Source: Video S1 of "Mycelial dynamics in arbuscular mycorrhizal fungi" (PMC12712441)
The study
A review of how the thread-like network (mycelium) of arbuscular mycorrhizal fungi is built, grows, withstands damage, interacts with other networks and coordinates its contents. It treats the mycelium outside the root (extraradical) and inside the root (intraradical) together.

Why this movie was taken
It illustrates the introduction of these two parts of the mycelium. It shows the fungus Rhizophagus irregularis colonizing roots of Helianthus tuberosus, grown in a transparent soil substitute made of superabsorbent polymer (SAP), which allows whole plants and fungus to be viewed. No stain or fluorescent marker is mentioned; the picture looks like ordinary transmitted light, so colours and dark areas are not a reporter. There is a single panel. The first frame is a wider view with a 50 µm scale bar; the last is a much closer view without one, so the bar does not apply throughout. No clock is printed, and frame interval and playback speed are not stated; many frames are repeats. No structures are labelled in the frames shown.

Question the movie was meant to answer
What, if anything, can be seen happening inside the fungal hyphae outside the root, inside it, and where they meet the root?

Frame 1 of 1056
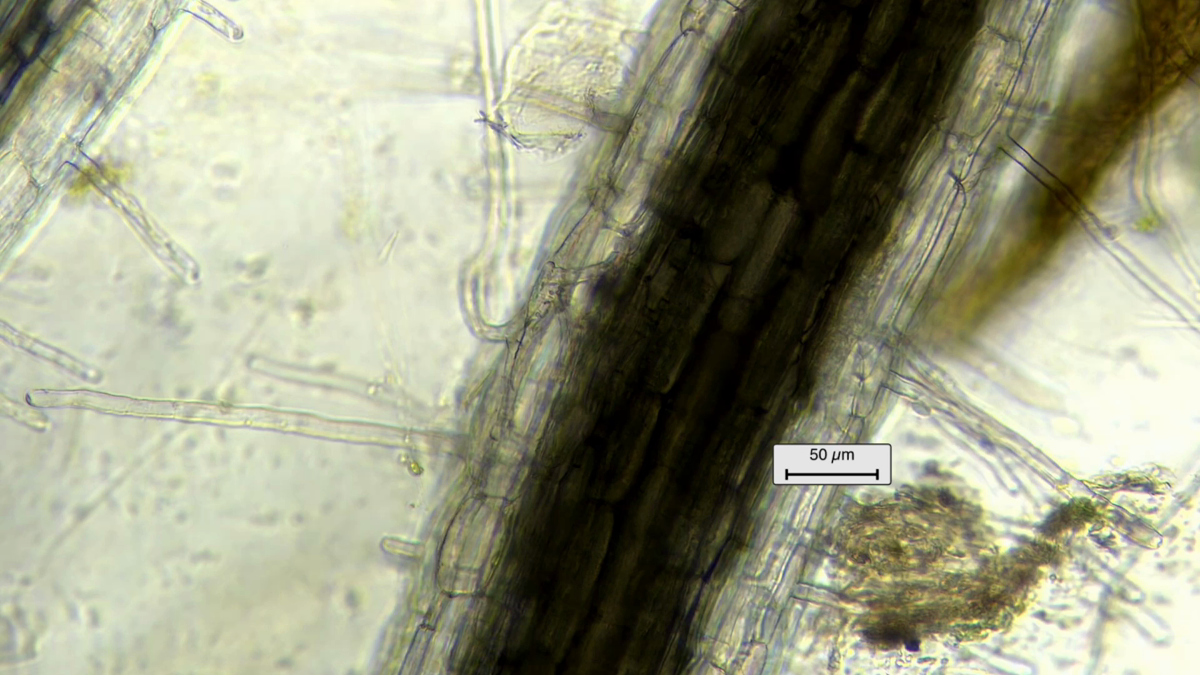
The system is a living *Helianthus tuberosus* root shared with *Rhizophagus irregularis*, an obligate symbiont that depends on plant carbon. In arbuscular mycorrhizas generally, extraradical hyphae gather phosphate and other nutrients, then enter through the epidermis; intraradical hyphae spread through the cortex and form arbuscules, where minerals are exchanged for sugars and lipids. Because the hyphae are largely coenocytic, cytoplasm carrying nuclei, lipid droplets and vacuoles can stream both ways between soil and root. The movie asks whether such traffic can be seen outside the root, inside it and at the junction.

Here the root appears structurally intact: elongated, clear epidermal cells flank an opaque core of cortex and stele, dark probably because the tissue is thick and air between its cells scatters light. The epidermis bears many blunt-ended tubes roughly 10 µm wide, mostly root hairs, some still short and so perhaps younger. One long tube runs beside the root and hooks into the epidermis, making it a candidate entry hypha, though a bent root hair is possible at this width. No arbuscules or intraradical hyphae can be resolved through the dark core, and the brown granular clump nearby is probably debris or microbes. A single frame cannot show whether any contents are moving.

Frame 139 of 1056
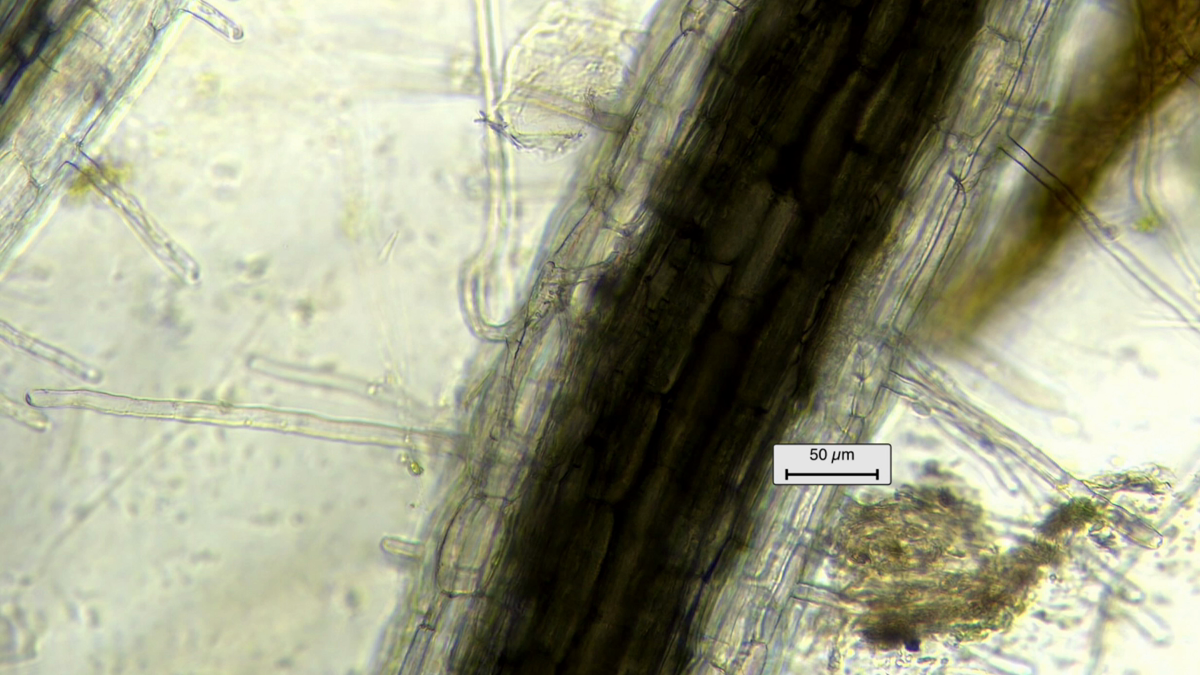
Neither the root nor the fungus visibly changes over this interval, because the picture is a held still. The epidermal cells keep their outlines, the root hairs and the hooked candidate entry hypha neither lengthen nor bend, and no granule moves along any tube or at the root surface.

This does not show that the system is at rest. In *Rhizophagus* networks grown on plates, hyphal tips advance about 300 µm per hour, whereas particles inside the hyphae move far faster, at times up to 20 µm per second [PMC11882455]. Streaming would therefore show long before growth in a live recording, if the granules give enough contrast. A still can show neither, so whether contents are moving remains open, and any traffic inside the cortex would also have to be seen through the dark tissue.

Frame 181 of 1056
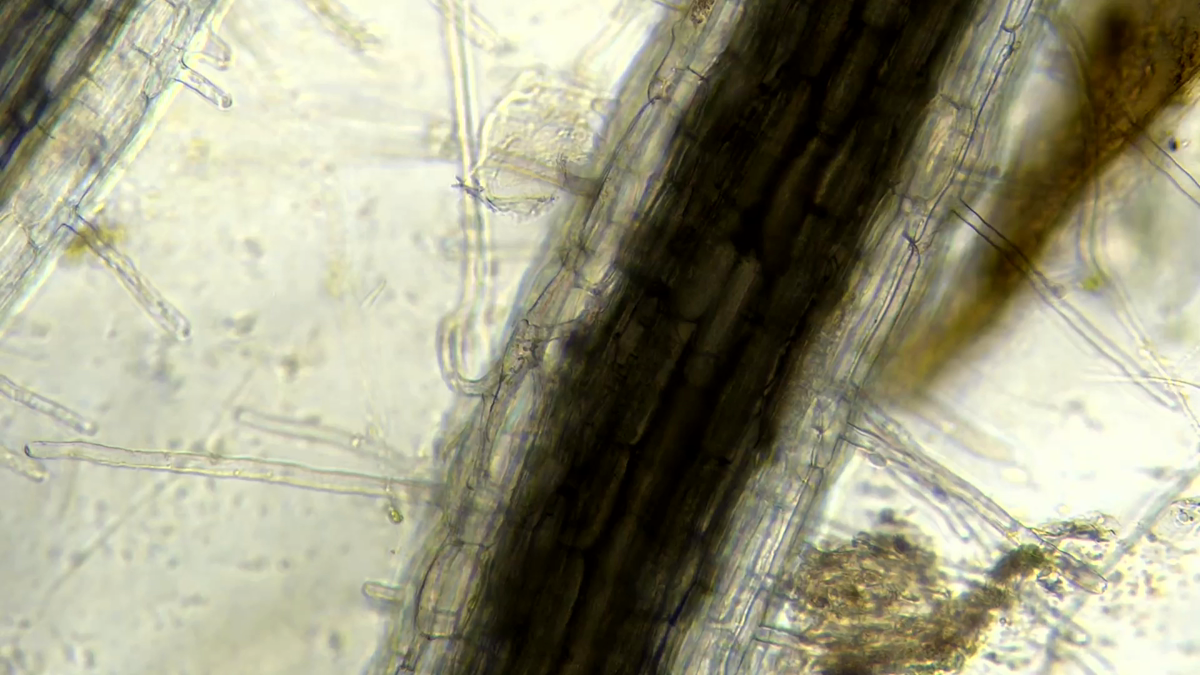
The root and fungus show no growth over this interval, and transport cannot be judged. The picture dissolves into a slightly wider view of the same root, so the briefly doubled root hairs and epidermal walls are not branching or movement. The longest root hair shortens by only about 5%, the same as the spacing between neighbouring structures, so it has neither grown nor shrunk. The hooked candidate entry hypha keeps its bend and its contact with the epidermis.

The wider field brings in more of the rhizosphere beside the root, including very thin, straight filaments that cross the broader tubes. Their narrowness fits fine extraradical hyphae better than root hairs, but no connection to the root can be traced, so this identification is a guess. Because the outgoing picture is a held still and the two views overlap for most of the interval, the lack of visible motion says nothing about streaming.

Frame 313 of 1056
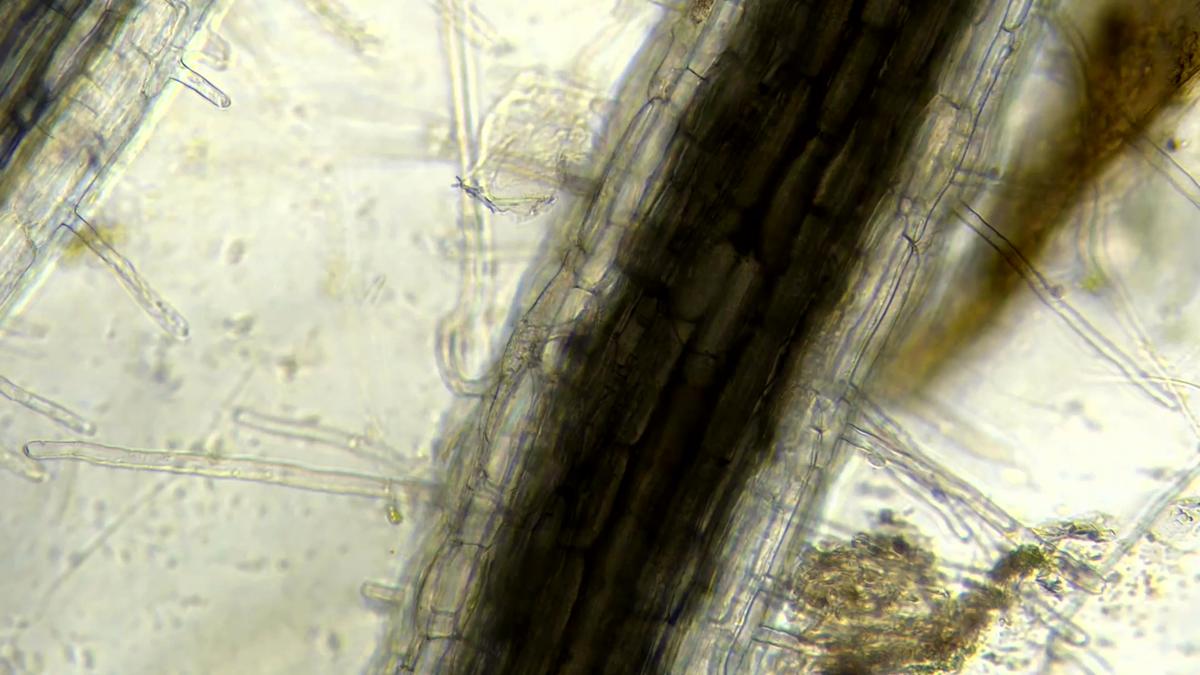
The hooked tube is now seen to carry a steady stream of contents out of the root. Bright and dark granular patches travel from just inside the epidermis, across the contact point, around the bend and up the far arm at roughly 0.12 to 0.17 µm per frame. Fainter patches also move outward along the upright tube beyond the hook and, inside the root, along fine lines in the outer tissue. If the movie plays in real time at 25 to 30 frames per second, this is about 4 µm per second, within the range known for arbuscular mycorrhizal hyphae, where flow runs both toward and away from the root [PMC11882455].

A one-way stream that crosses the root surface fits a hypha better than a root hair, whose streaming loops within one cell. The cargo is unlabelled; lipid droplets, vacuoles and nuclei are all possible. The tube itself does not grow or bend.

Focus also shifts, sharpening some epidermal walls, but a focus change would not move patches in one direction along a curve. An oval microbe turning in place in the medium confirms that this stretch is live.

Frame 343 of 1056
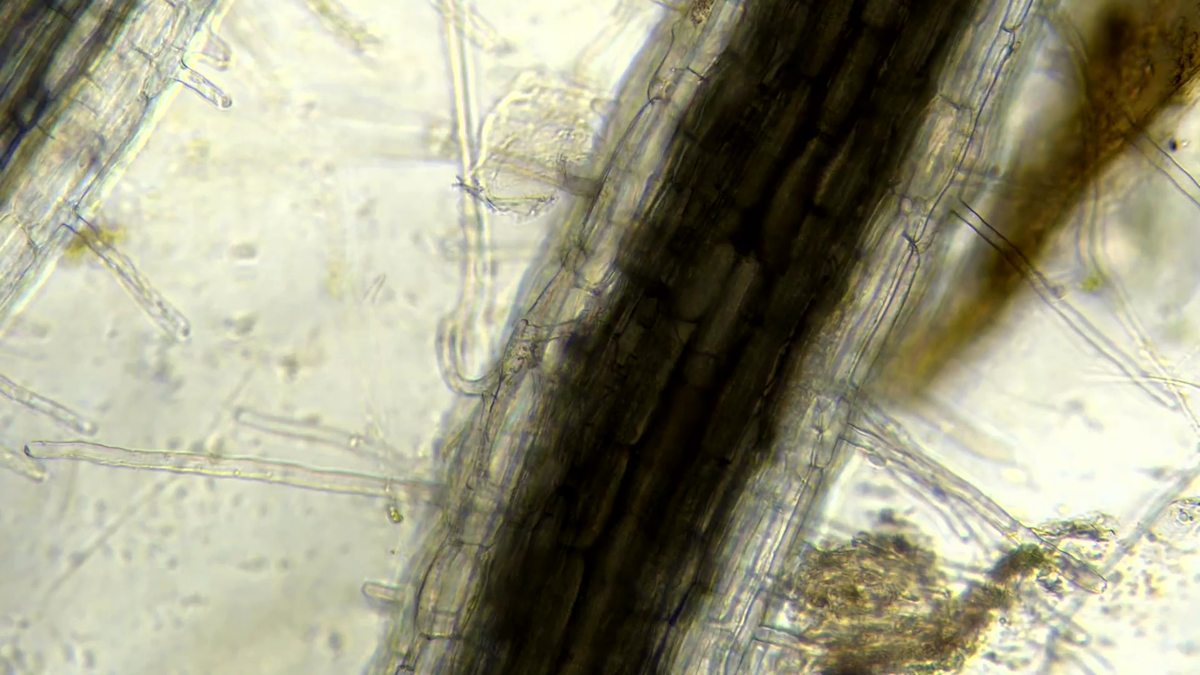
The stream through the hooked tube continues without a pause, still running from the root toward the outside at about 0.15 µm per frame at the contact point and up to about 0.2 µm per frame in the hook. Neither the tube nor the root grows, and the root hairs keep their lengths and attachments. One tube running from the epidermis into the brown clump shows a closed, rounded end, which fits a root hair better than a hypha continuing into the soil.

Where the hook meets the root, fine dark lines cross the epidermis toward the outer cortex. Faint contents also move outward along this track, so at least part of it is probably a hypha inside the root that feeds the hook, although folded plant walls may contribute some of the lines. The motion there is weak, and the tissue is darker and more scattering, so the inner source cannot be traced. The focus drifts only slightly, which cannot explain a steady one-way movement.

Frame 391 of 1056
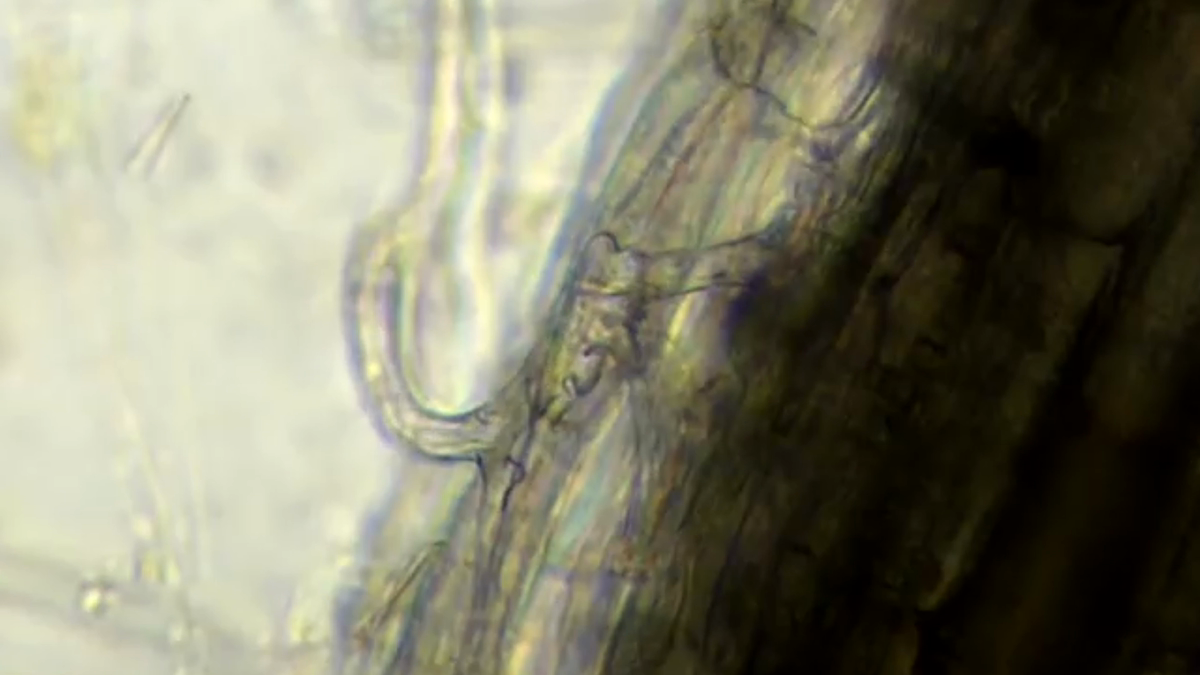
In a threefold enlargement of the same recording, the hooked tube clearly carries its granular contents outward, from the contact point around the bend and up the arm at about 0.15 µm per frame. Just inside the outer epidermis, where there is granular material and a small curled, dark-edged structure, patches move toward the contact point at a similar rate. The stream therefore crosses the root surface, making this tube a hypha that links the inside of the root to the soil.

Further in, two dark edges cross the outer tissue toward the opaque cortex, about one hook-width apart. Faint movement in the same direction between them suggests that they may be the two sides of one tube rather than separate fine hyphae.

In arbuscular mycorrhizas generally, a hypha crosses a living epidermal cell inside a plant-built compartment, often coiling in the outer layers before reaching the cortex. The curled structure would fit such a coil, but it stays in place and clumped plant contents would look similar. The wall crossing itself is not resolved.

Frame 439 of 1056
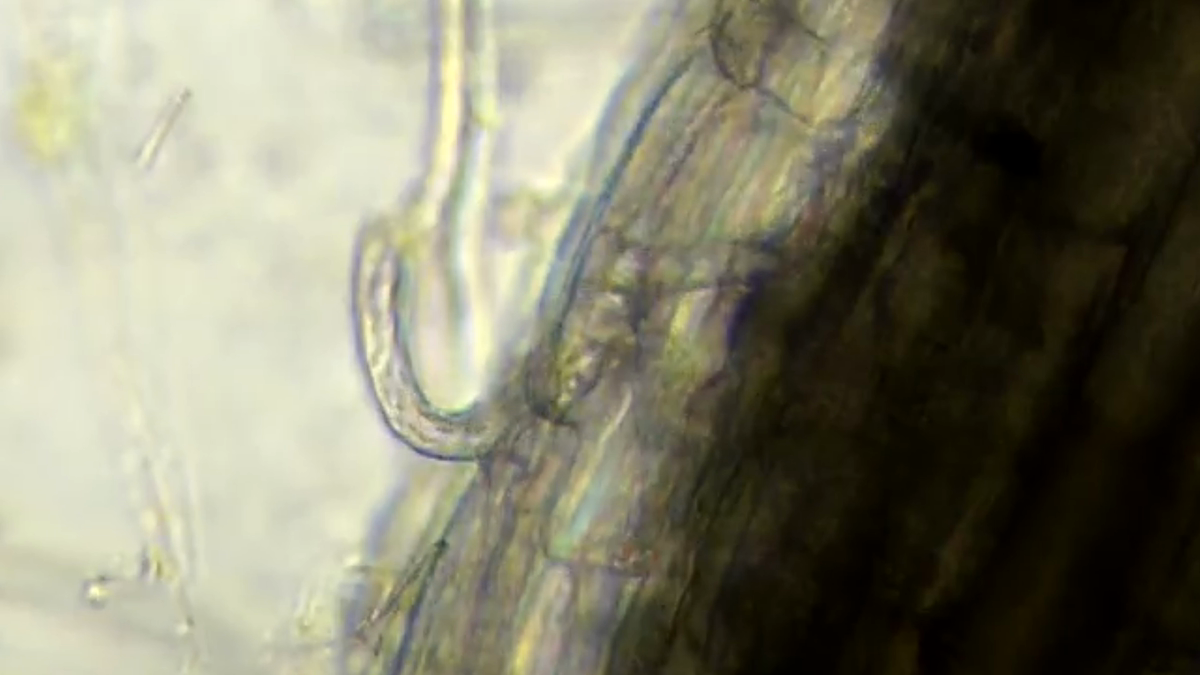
The hypha's contents keep flowing outward while focus moves through the junction. The walls of the bend and its mottled interior sharpen, and the patches in it travel away from the root, up the arm and through the shoulder into the upright tube. Hook and upright tube therefore share one stream, so they are connected rather than two tubes that happen to overlap. A filled, streaming tube is also alive.

Inside the root, the curled structure and the two edges blur because they lie at another depth; they have not dissolved. Outward movement just inside the contact point fades with them, so its weakening reflects lost focus and not a stopped flow.

In arbuscular mycorrhizal hyphae such granules could be lipid droplets, vacuoles or nuclei. Flow away from the root could carry plant-derived carbon to the outer mycelium, but nothing here reports the cargo. Neither the hook nor the root grows.

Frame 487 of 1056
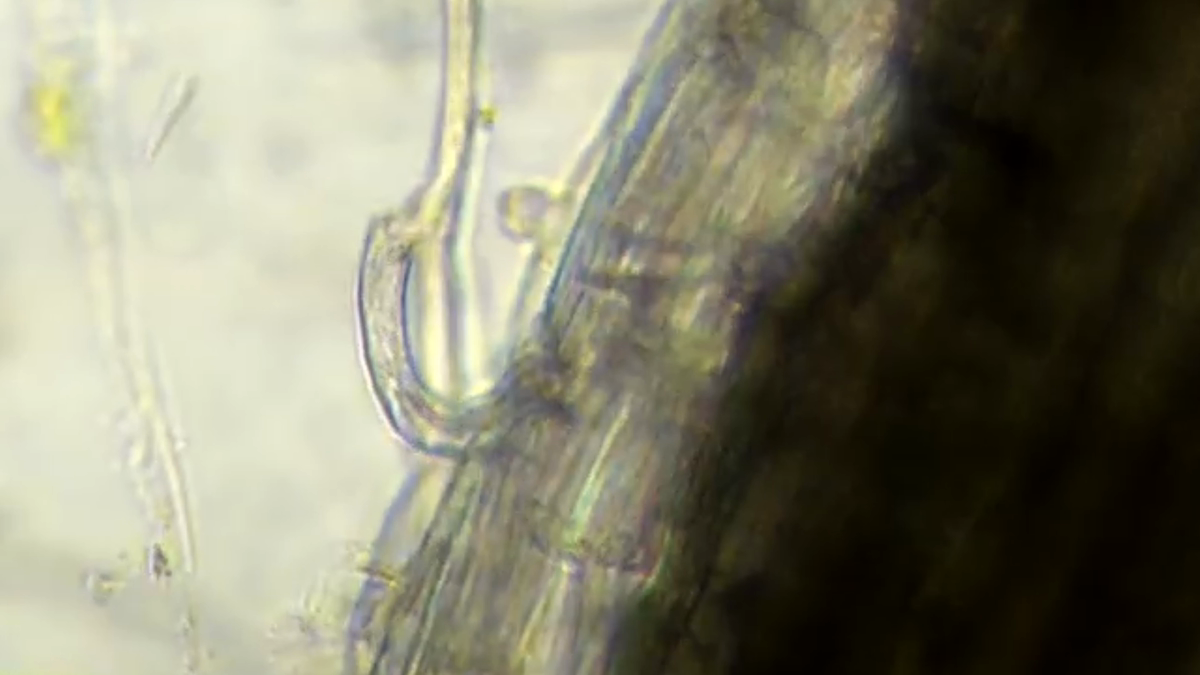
The hypha now shows where its outward stream goes beyond the hook. Granules rise along the arm, turn through the blunt shoulder and continue up the upright tube, away from the root, at about 0.17 to 0.2 µm per frame. The shared stream confirms a real join at the shoulder. A paler, straight tube running from the shoulder back toward the root begins to show movement in the opposite sense, away from the shoulder, so it may be another branch of the same hypha.

At its other end, the arm curves up over the root edge and runs into a dark, folded patch. The curled structure and the paired edges further inside blur, so the flow there can no longer be followed.

A small rounded knob on the epidermis near the hook comes into focus gradually. It has not newly formed; it could be a short root hair or a fungal swelling. The tubes and the root do not grow.

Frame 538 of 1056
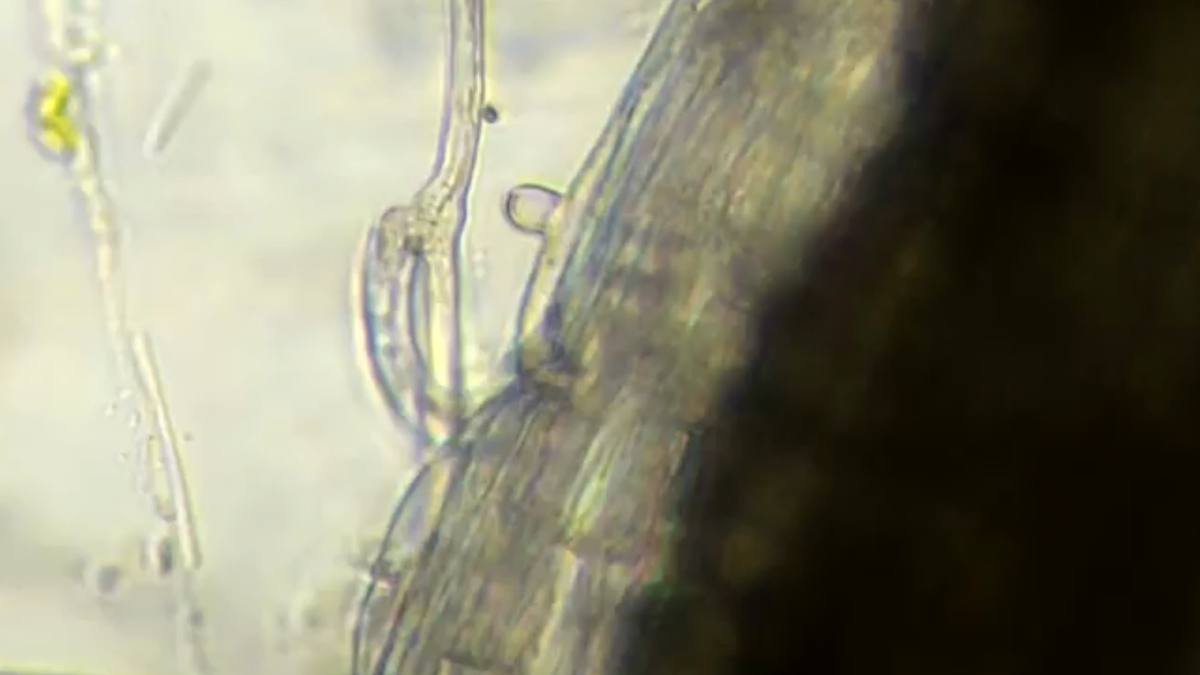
The stream divides at the shoulder. Granules rise through the side arm, and most of the visible stream continues up the upright tube, away from the root, at nearly 0.2 µm per frame. Others turn sharply inside the shoulder and run down the pale tube toward the root edge at about 0.15 to 0.2 µm per frame. The pale tube is therefore a third arm of the same hypha and not a separate hair. Three arms joined by a shared, dividing stream are expected of an aseptate fungal network, and an unbranched root hair cannot do this. Where the lower arm leads is not visible: it may reach the root as a second entry or pass across it.

At the root, the outer walls of two neighbouring epidermal cells converge on the dark folded patch, so the patch may be largely their boundary. In arbuscular mycorrhizas generally, hyphae often enter between epidermal cells. The knob has a smooth, rounded wall that appears continuous with the upper cell, so it is more likely an emerging root hair than a fungal swelling.

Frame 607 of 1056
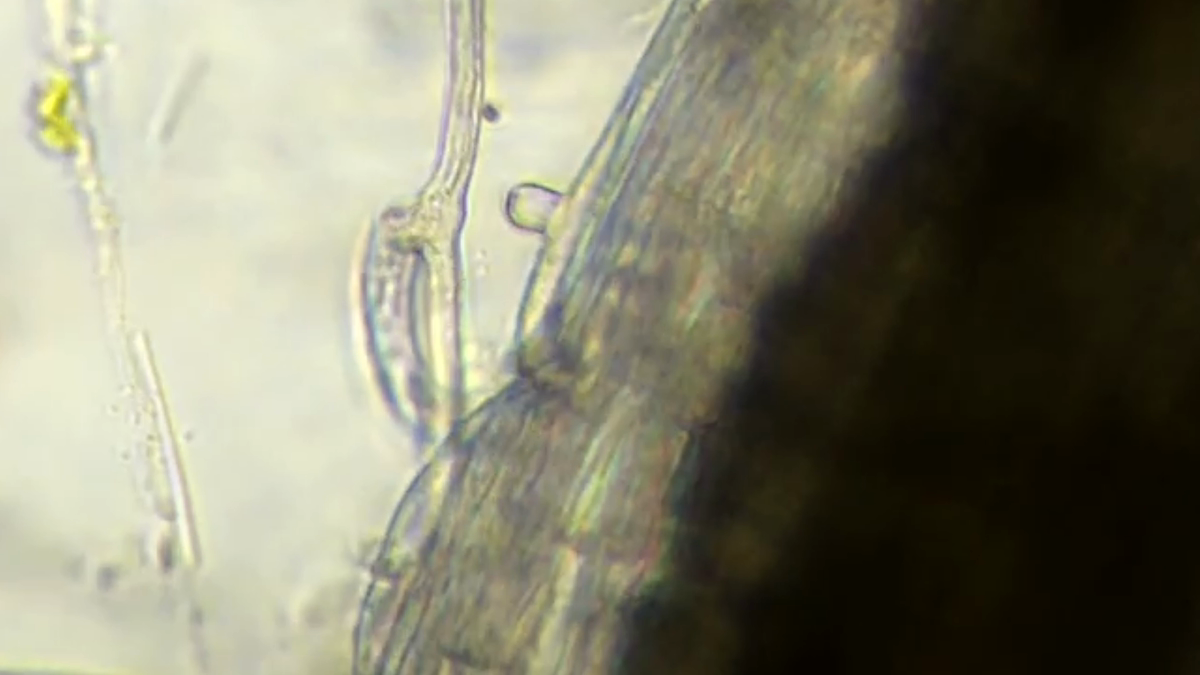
The three-way traffic at the shoulder continues steadily. Granules leave the side arm, cross the shoulder and ascend the upright tube in streaks at nearly 0.2 µm per frame, while others slip around the inner corner and descend the lower arm toward the root. The changing clusters at the shoulder are this traffic passing through, with small bodies arriving from the arm and leaving by two routes. The nearby knob and epidermal walls stay in place.

The movement is not produced by focus: it keeps its direction as focus moves one way and then begins to return. The upright and lower tubes carry opposite flows because they lead away from a common junction, and each is mainly one-way in this view. In plate-grown arbuscular mycorrhizal networks, flow in both directions within a single hypha is common [PMC11882455]; a slower or fainter return stream here could have been missed.

What drives the flow cannot be told from the images; pressure differences and motor proteins are both possible. Neither the tubes nor the root grows.

